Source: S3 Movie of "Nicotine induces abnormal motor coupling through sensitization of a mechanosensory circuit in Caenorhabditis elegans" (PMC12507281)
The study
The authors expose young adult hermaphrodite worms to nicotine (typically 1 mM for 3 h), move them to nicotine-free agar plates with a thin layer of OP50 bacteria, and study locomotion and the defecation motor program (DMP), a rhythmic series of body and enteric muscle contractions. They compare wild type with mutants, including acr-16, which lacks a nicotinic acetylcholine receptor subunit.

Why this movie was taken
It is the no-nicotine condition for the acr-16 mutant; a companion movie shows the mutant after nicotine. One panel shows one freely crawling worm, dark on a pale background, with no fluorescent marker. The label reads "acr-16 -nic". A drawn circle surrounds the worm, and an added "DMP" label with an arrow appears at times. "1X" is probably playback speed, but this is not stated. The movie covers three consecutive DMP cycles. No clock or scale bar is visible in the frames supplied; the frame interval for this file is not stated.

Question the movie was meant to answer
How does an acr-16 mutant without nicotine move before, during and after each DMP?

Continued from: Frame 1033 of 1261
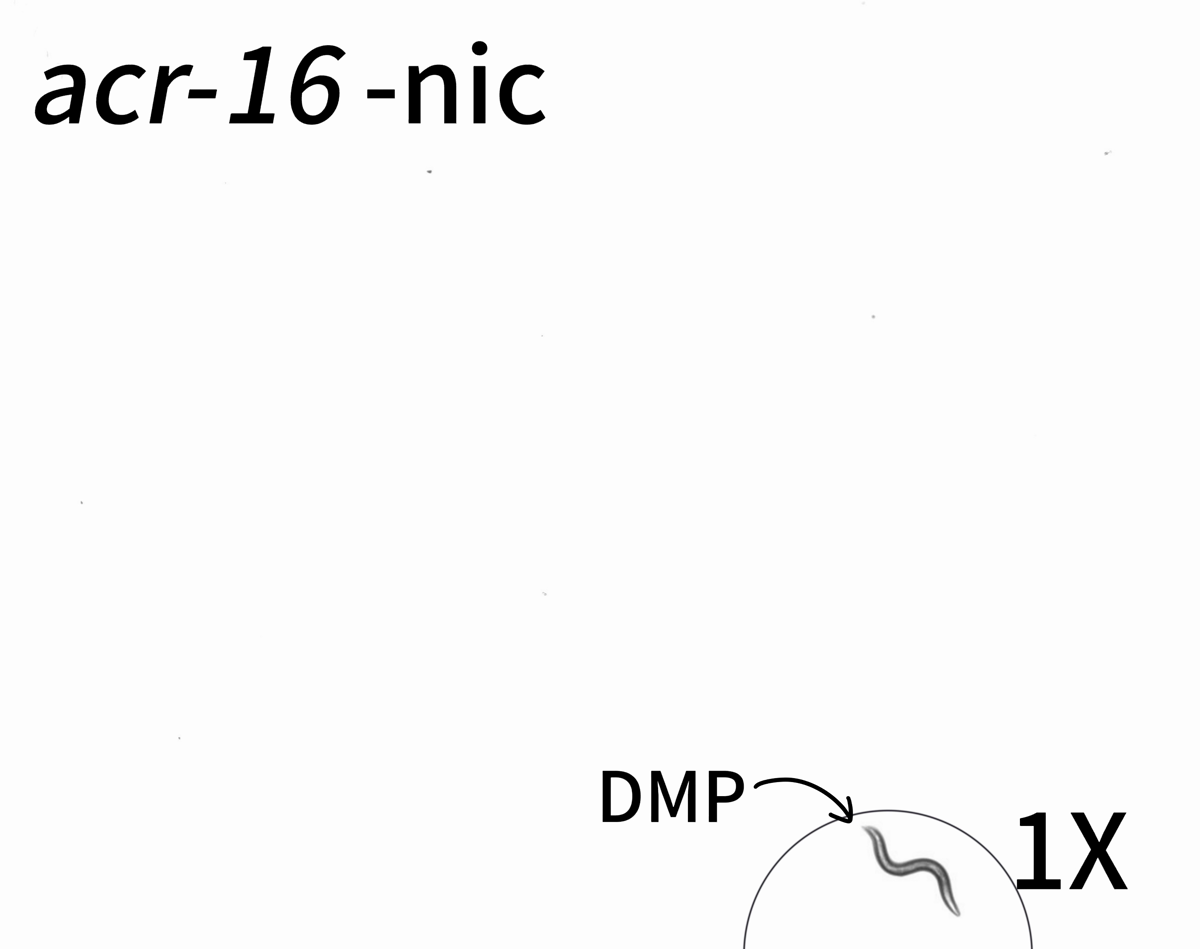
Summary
In *C. elegans*, crawling is driven by cholinergic and GABAergic motor neurons that bend the body in alternating waves. A calcium clock in the intestine separately triggers the DMP, and the two programs share body muscle. With no clock or frame interval, times here are frame numbers; distances are in body lengths because the circle shows the worm at about twice its size.

The *acr-16* mutant crawled forward with alternating bends (1–139). At the first marked DMP (139) it slowed, came to a near standstill (about 190–210), and was recovering by 232 without reversing. It was crawling forward well before 334, then ran about 7.4 body lengths nearly straight in the 10X stretch to 493. At the second DMP (595) it slowed to less than half its pace, then stood almost still after the mark had gone (about 694–754). It next ran forward, with one brief reversal and small turn in mid-cycle (about 850–862). At the third DMP (1033) it slowed again, almost stopped (about 1075–1135), and was crawling forward by 1165. With each mark the tail became blunter and the body shortened by about 3–6%, probably the posterior body contraction. Expulsion was not resolved. ACR-16 is therefore not required for coordinated bending, for a recurring DMP or for slowing during it; other muscle receptors, probably levamisole-sensitive ones, likely sustain crawling.

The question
Answered for this worm. Before each DMP the untreated mutant crawled forward. During each it slowed, with a near standstill in the first and third, and advanced only 0.13–0.26 body length over about 100 frames. Afterwards it moved forward again, promptly after the first and third and following a further pause of about 60 frames after the second. No DMP was accompanied or followed by a clear reversal, lasting arrest, paralysis or cramping. Marks were about 1,890 and 1,710 real-time frames apart if the 1X and 10X labels are playback speeds; speed in seconds cannot be given. In the companion movies, an untreated wild-type worm also slowed on average during marked DMPs without a clear sustained reversal, a nicotine-treated wild-type worm backed up after each one, and a nicotine-treated *acr-16* worm did not. One worm per condition suggests, but does not prove, that ACR-16 is needed for the nicotine effect.

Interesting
1. Forward progress stopped without the muscles going quiet: the head kept swinging during the first DMP (139–232) while the mid-body stood still. The DMP may uncouple head bending from wave propagation along the trunk. Confidence: moderate for the observation, low for the cause. Curvature kymographs with motor-neuron calcium imaging would test this, and *nlp-40* or *pbo-5* mutants could show which DMP signal is responsible.

2. The mutant kept a broadly constant heading, ending about 13 body lengths from its start by the third mark (34–1033), with one brief reversal and small turn seen. Its steering circuits may favour sustained runs, or a food or chemical gradient may guide it. Confidence: high for the heading, low for the cause. Tracking many mutants and wild types on uniform lawns would tell.

3. Net travel between marked DMPs fell from 8.4 to about 4 body lengths in cycles of similar length, and the second DMP was followed by the longest pause and later a reversal. This could be a shift from roaming toward dwelling, or chance in one animal. Confidence: moderate for the slowing, low for the cause. Long unedited tracking with serotonin- and PDF-pathway mutants would test it.

